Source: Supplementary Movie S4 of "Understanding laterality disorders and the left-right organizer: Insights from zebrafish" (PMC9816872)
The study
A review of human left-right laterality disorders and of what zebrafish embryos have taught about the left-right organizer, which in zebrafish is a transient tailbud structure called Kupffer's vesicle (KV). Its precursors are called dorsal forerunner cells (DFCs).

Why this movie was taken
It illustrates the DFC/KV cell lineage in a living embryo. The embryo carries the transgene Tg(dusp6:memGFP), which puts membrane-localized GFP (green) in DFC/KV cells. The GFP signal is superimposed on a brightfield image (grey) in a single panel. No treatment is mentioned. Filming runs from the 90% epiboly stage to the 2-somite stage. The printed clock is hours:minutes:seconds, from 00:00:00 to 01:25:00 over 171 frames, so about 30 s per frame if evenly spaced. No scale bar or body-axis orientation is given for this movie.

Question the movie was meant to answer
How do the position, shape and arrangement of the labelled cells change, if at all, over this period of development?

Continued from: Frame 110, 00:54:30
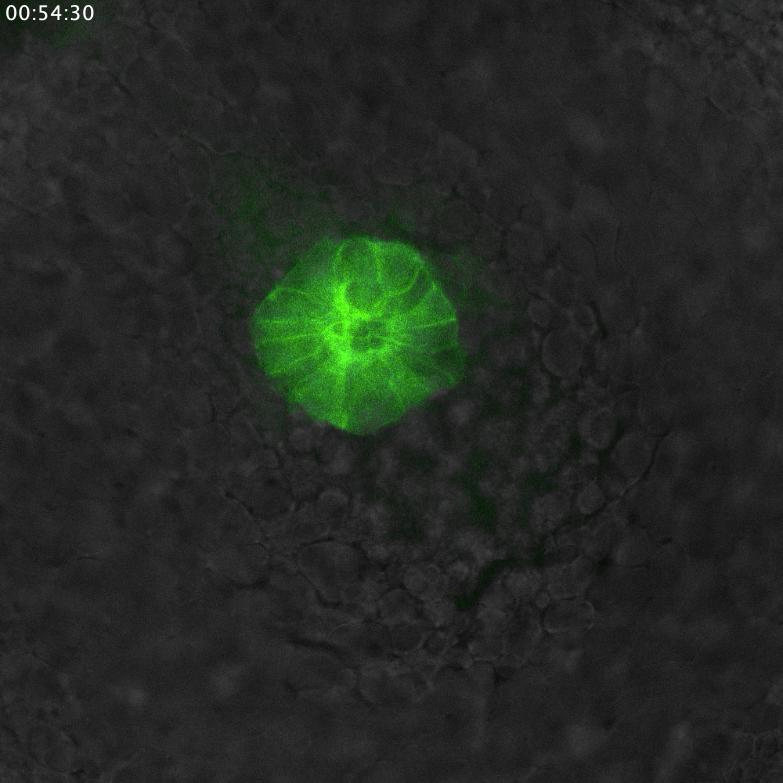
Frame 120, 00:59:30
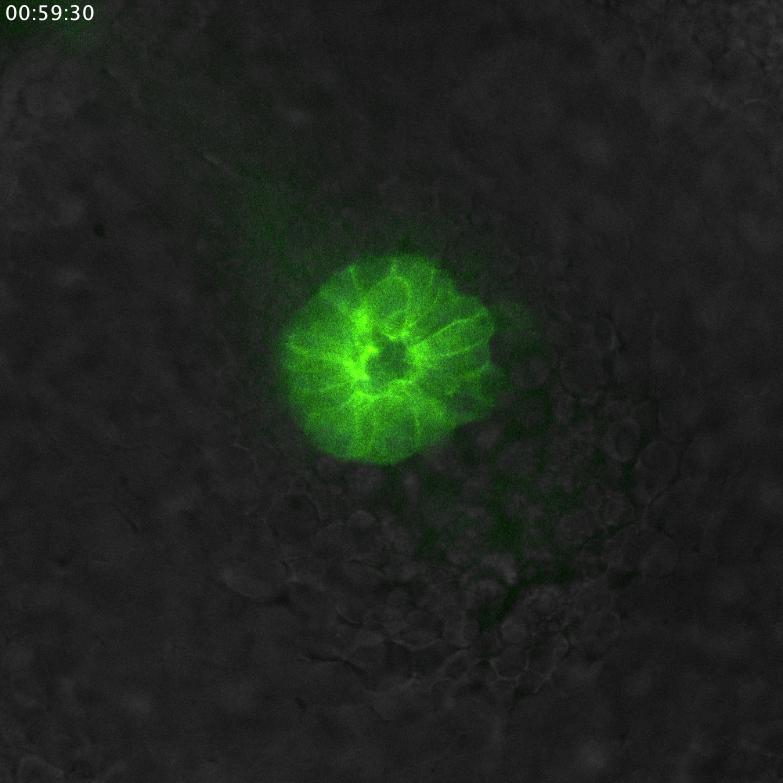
The rosette is opening a lumen, so the DFC cluster is becoming Kupffer's vesicle. The memGFP strands crossing the central compartment fade from about 55:30. By 57:00 the pockets have become one largely clear cavity rimmed by bright membranes, and its area grows by about 40% between 56:00 and 59:30. Its persistence, with wedge cells ending at its rim, makes a focal effect unlikely and favours the earlier reading of merging apical spaces over crossing cell tips. The whole group's cross-section also grows, by roughly an eighth, so at this first stage the organ swells as the cavity opens. In other work, CFTR must reach the apical membrane for this lumen to expand (PMC7062744); chloride and water secretion probably drives the widening, but neither fluid flow nor cilia can be seen here.

Membranes remain piled up on one side, where a small dark pocket beside the cavity becomes hard to separate from it and may have joined it. In the division region, an oval cell tapers to the rim, perhaps a daughter reintegrating, though identity is uncertain. On the closure-side flank, basal ends bulge and scallop the border, and a dark, membrane-bounded compartment near the basal edge is clear at 55:30 to 56:30, blurs, then reappears from 58:30; it is probably a dimly labelled or unlabelled cell. Surrounding tissue shares most of the displacement.

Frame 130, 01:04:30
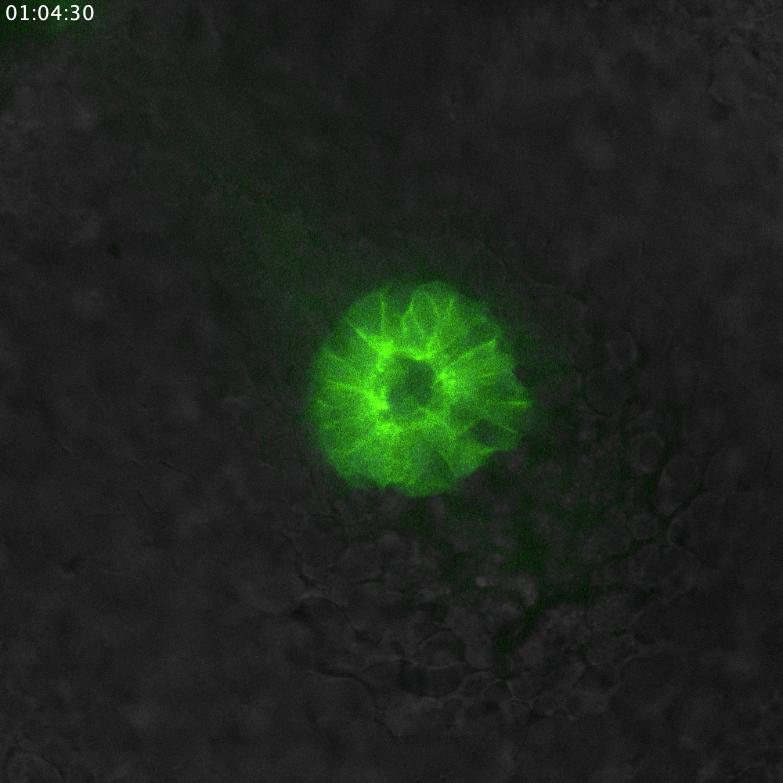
Kupffer's vesicle keeps enlarging its lumen steadily. The cavity becomes rounder and about a fifth wider, gaining more than half in area over these five minutes, while the outer border expands only slightly. The surrounding wedges must therefore be shortening or shifting out of this plane as the space grows. Continued fluid secretion, probably CFTR-dependent as known from other work, would explain this, though neither fluid nor pressure is visible.

The memGFP-rich pile projecting into the cavity from one side retracts into the rim, probably as folded or still-joined apical membranes are drawn apart. Bright spots remaining around the rim could be crowded cell junctions. In the division region, the oval cell briefly looks like a compact ring at about 61 minutes, then reappears as a wedge tapering toward the rim, supporting reintegration, although focus may contribute.

On the closure-side flank, the dark compartment near the basal edge persists and gains sharp memGFP borders from about 60 minutes; it is probably a dimly labelled cell or an intruding neighbour, not an extra lumen. Surrounding tissue again shares most of the displacement.

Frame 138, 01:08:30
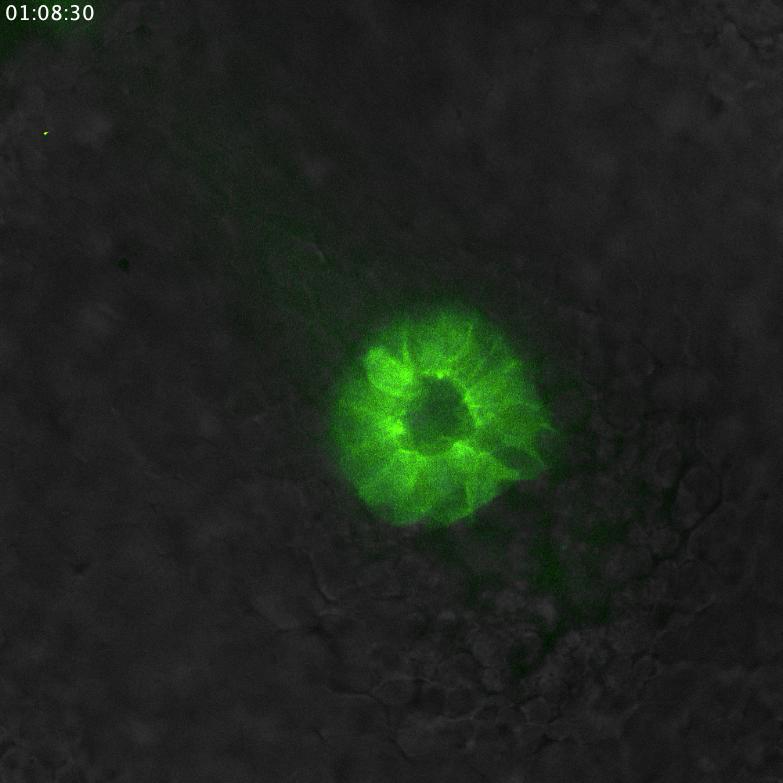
Kupffer's vesicle keeps inflating, and its wall is becoming a smoother epithelium around one lumen. The cavity widens by roughly a quarter while the outer border barely changes, so the wedge cells again shorten or slip out of this plane. Continued fluid secretion would explain this. The broad, memGFP-rich membrane piles at the rim thin into a sharper edge with discrete bright points where cell sides meet the lumen. These are probably apical junctions being spread apart as the surface stretches, though no junction marker is present.

On the flank facing the faint labelled cells, one wall cell stands out from about 67 minutes and is a bright, smooth-edged oval against the rim by 68:30. It differs from the cell that divided at 50 to 51 minutes: memGFP fills its whole outline, about half again as bright as the wall, whereas the dividing cell's interior matched its surroundings. Strong expression or membrane seen face-on is therefore likelier than mitotic rounding, and no division is visible.

On the closure-side flank, the dim compartment persists with a clearer memGFP outline and a pointed basal end, favouring a weakly labelled cell within the wall over an intruding neighbour.

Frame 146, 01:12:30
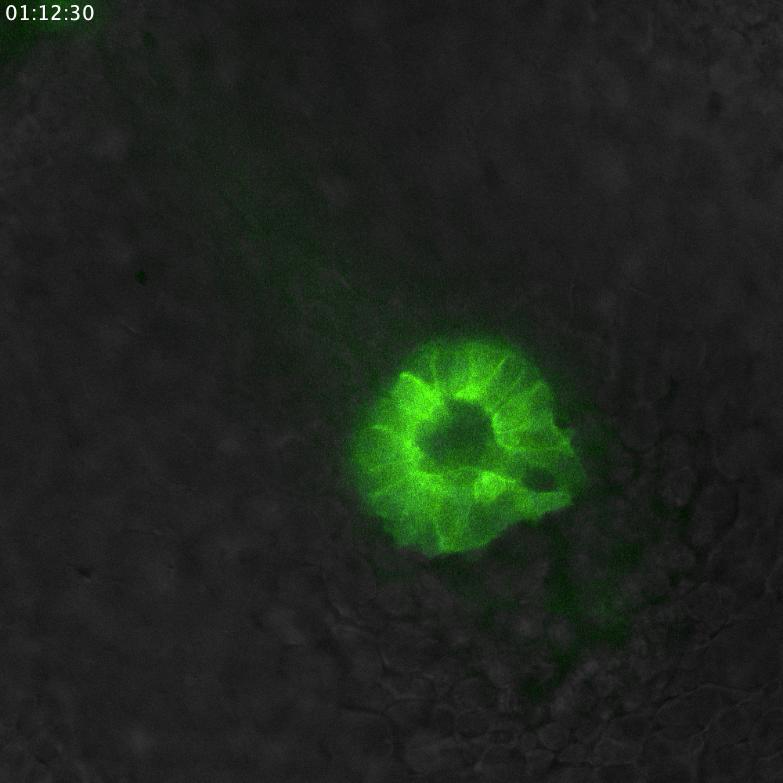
Kupffer's vesicle goes on inflating, now unevenly. Mainly from about 70 to 72 minutes the cavity broadens along one axis while the other shortens briefly and then recovers, so its area in this plane still grows by about a fifth or more. Uneven wall tension or a tilt of the vesicle could shape the growth this way while secretion continues. The wedge cells away from the closure side now show straighter, more regularly spaced memGFP sides, as in a more ordered epithelium, although focus may help.

The bright wall cell gives no pair of daughters: its oval becomes a broad, angular wedge that still tapers to the rim at 72:30. This supports an ordinary, strongly labelled wall cell over one in mitosis.

On the closure-side flank, a bright, rounded cell profile emerges by the rim from about 70:30, then looks more angular. The compartment beside it becomes darker and more sharply oval, so an unlabelled cell or fluid gap is now as plausible as a weakly labelled wall cell. Surrounding tissue shares most of the displacement.

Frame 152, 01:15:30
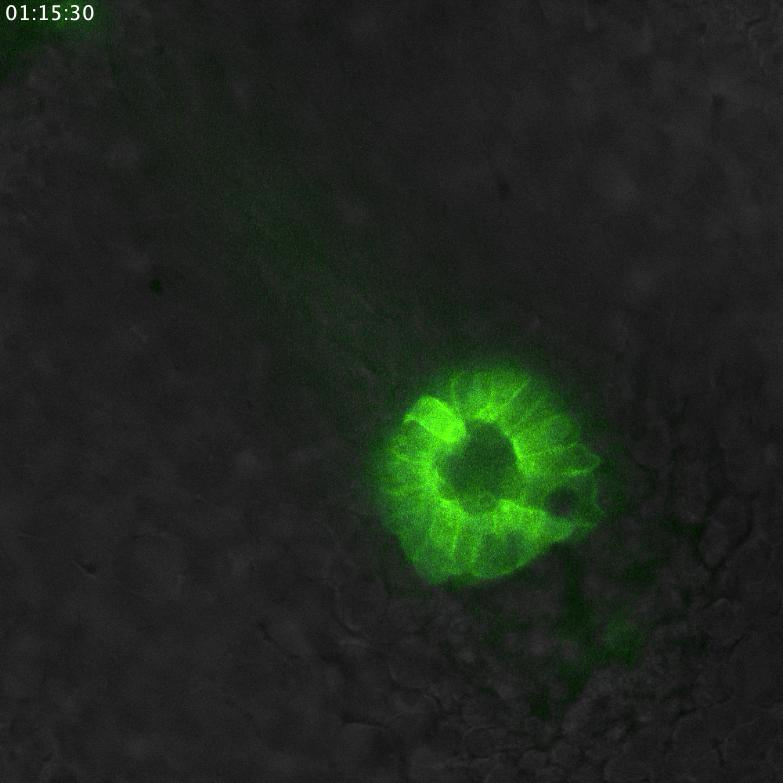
Kupffer's vesicle keeps inflating, now mainly along the axis that had lagged. The cavity deepens most clearly from about 73:30 and becomes rounder and larger, while the outer border again hardly grows. Continued fluid secretion, with wedge cells flattening or shifting out of this plane, would explain this. The rounded profile at the closure-side rim flattens into a wedge, and a tiny ring by that rim at 75:30 could be a bulging cell apex.

The bright wall cell sharpens from about 74:30 into a smooth-edged block protruding slightly into the lumen. Its even memGFP may come from membrane seen face-on or from strong expression; there is no furrow and no daughters.

Thin memGFP membranes with pointed basal corners now enclose the dark closure-side compartment and its dim surround. This again favours a weakly labelled wall cell, although an enclosed unlabelled cell remains possible. Surrounding tissue shares much of the displacement, but not clearly all.

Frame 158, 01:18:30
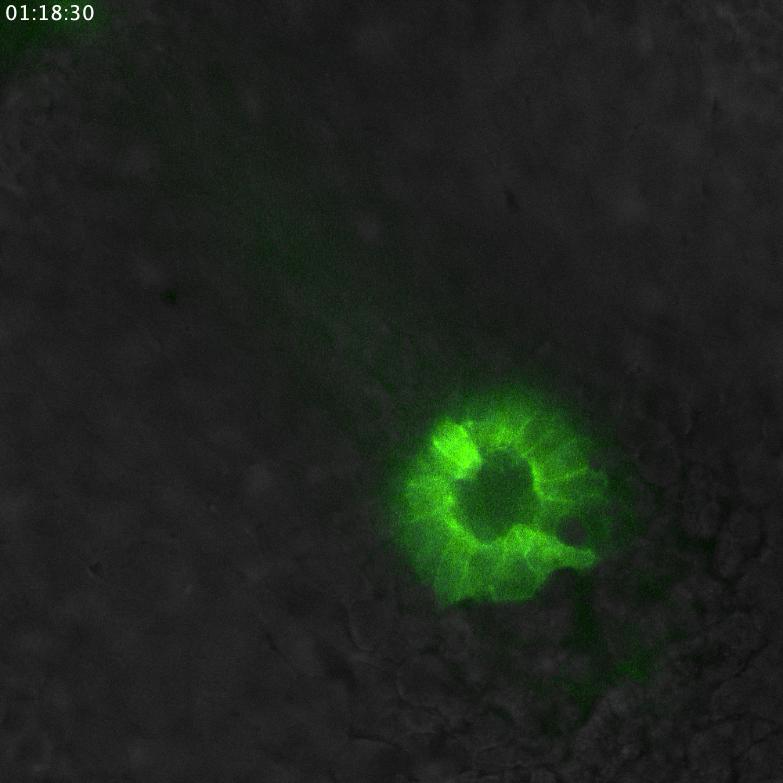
Kupffer's vesicle pauses its expansion in this plane: the lumen keeps about the same width and depth, while its rim becomes slightly more angular as wedge cells press unevenly against it. Secretion may continue if the vesicle is growing in depth, which one plane cannot show. The tiny ring flagged at the rim is gone by 76:00, so it was a passing cell profile at most.

The bright wall cell stays against the lumen but narrows without a furrow or daughters, further weakening mitosis in favour of a columnar cell with strong membrane signal.

On the closure-side flank, the thin memGFP membranes around the dark compartment fade from about 77:30, while the neighbouring wedge narrows into a blunt basal arm above a deepening notch in the border. Basal remodelling is possible, but other cell sides blur too, so a changing focal level probably contributes. The compartment itself persists, its identity unresolved.

The vesicle moves somewhat farther than much of the surrounding tissue, so this displacement is not purely whole-field drift.

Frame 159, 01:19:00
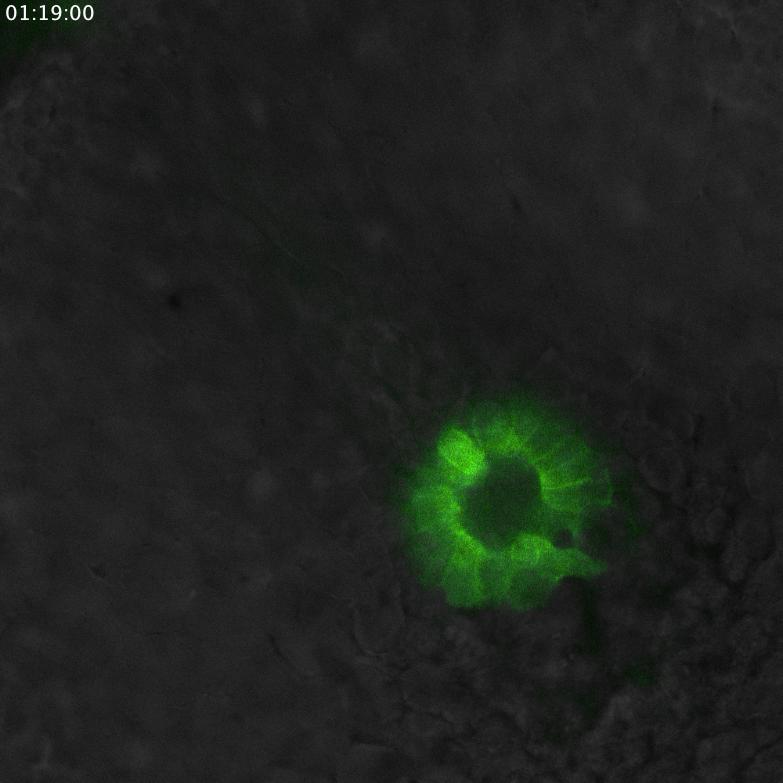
Kupffer's vesicle keeps its single lumen and radial wall with no clear expansion over this half-minute; the cavity widens too little to separate from blur at its rim. The memGFP signal softens around the wall while unlabelled cells also change texture, so a different focal level probably explains most of the altered outlines.

The bright wall cell now looks like a smoother oval against the lumen, but it has no furrow or daughters. Given how often its outline has changed, this does not revive mitosis. On the closure-side flank, a rounded cell profile bulges at the rim and the neighbouring basal arm tapers to a point.

The dark compartment looks smaller and nearer the lumen, with a dim area now on its basal side. That could be an oblique slice through one weakly labelled cell, or a small vacuole or fluid pocket beside it. Labelled material still separates it from the lumen, so no fusion is shown.

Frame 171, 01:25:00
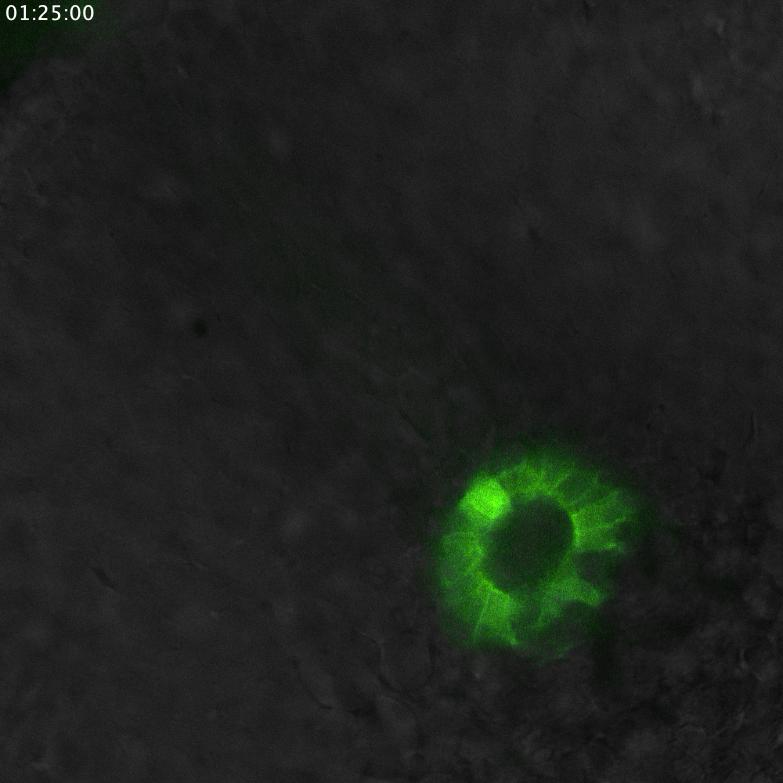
Kupffer's vesicle ends the movie with one large, smooth oval lumen that is still enlarging, but now slowly. Its area gains at most about a fifth over these six minutes, depending on where the dim rim is drawn, and its long axis hardly changes, while the outer border does not grow. Any further wall thinning in this plane is therefore modest; secretion may continue if the vesicle is growing in depth.

The small dark compartment on the closure-side flank disappears by about 82:00. In its place, thin memGFP membranes outline a larger, dim wedge that is widest basally, and a second dim area appears farther along that flank. Weakly labelled wall cells now seem likelier than fluid pockets, although unlabelled cells between labelled neighbours, or a focal change, remain possible. The pointed basal ends beside them may simply be the labelled cells' edges.

The bright cell becomes compact and blocky without dividing, and stands out more as the rest of the wall dims. Nearby tissue now moves nearly as far as the vesicle, so most of this displacement is shared. Over 85 minutes, a compact DFC cluster has become a radial wall around one lumen; cilia and flow are not visible.

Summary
Dorsal forerunner cells (DFCs) build Kupffer's vesicle by holding together as a group, then converting into a hollow epithelium. At 00:00 memGFP outlines a compact, oblong cluster near the closing blastoderm margin. Between 4 and 12 minutes cells fill the smooth vegetal centre. From about 16 minutes DFC membranes converge on shared internal points, and by 23:30 wedge-shaped cells taper to a focus. Between 27 and 49 minutes the cells elongate and the rosette becomes nearly complete, probably as separate apical sites merge; short flank protrusions at 26–31 minutes stop as the border smooths. A ring at the centre from 24:00 shrinks and is lost by about 49 minutes, so it was probably a cell profile, not the lumen. One cell divides at 50:00–51:30. Small dark pockets gather at the centre and, by about 57:00, have become one clear cavity. Its area then grows four- to fivefold, mostly before about 77 minutes and slowly afterwards. From other work, CFTR at the apical membrane is needed for this expansion (PMC7062744), and the finished organ uses ciliary flow to bias left-right patterning. The movie shows neither apical proteins, secretion, cilia nor flow.

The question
The movie answers this clearly for shape and arrangement, and partly for position. The cells change from an irregular packed cluster (00:00) to an early rosette (23:30), a rounded radial rosette with central pockets (54:00), and a wall around one lumen (68:30, larger at 85:00). The group also travels steadily in the direction of the closure site. It covers nearly twice the distance of neighbouring tissue between about 12 and 20 minutes and stays clearly ahead until 35, but usually only about 10–40% more afterwards, so most later displacement is shared and the cells' own migration cannot be isolated. A single plane with a changing focal level, including abrupt shifts at 24:00 and 79:00, leaves depth and individual cell histories uncertain.

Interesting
1. The organ's cross-section grows by roughly an eighth as the cavity opens (54:30–59:30), but changes little after about 65 minutes while the lumen keeps enlarging. Wall cells may shorten, or the vesicle may deepen or rearrange out of plane; in other embryos KV cells shorten from apex to base and grow taller dorsoventrally from the 2-somite stage (PMC5800858). The observation is secure in this plane, but its cause is uncertain. Three-dimensional imaging with cell and lumen volumes, with and without CFTR function, would separate these options.

2. A rosette cell divides beside the central focus about five to six minutes before the single cavity is clear, and its daughters appear to stay in the group at first. Cytokinetic bridges are reported to help start the lumen (PMC7062744), but only the earliest divisions seem to be required, later ones being dispensable and sometimes ending in extrusion (PMC12148018). The division is fairly certain; a causal link for one this late is a guess and perhaps unlikely. Imaging bridge and apical markers, then ablating this dividing cell, would test it.

3. Dim, membrane-bounded compartments appear on the closure-side flank from about 55 minutes, are continuous from about 58:30, and end as wide basal wedges. Weakly labelled wall cells are likeliest, perhaps reflecting mosaic expression or different origin; unlabelled intruders remain possible. I am moderately confident they are cells. A ubiquitous membrane marker plus photoconversion of DFCs would establish their identity and lineage.

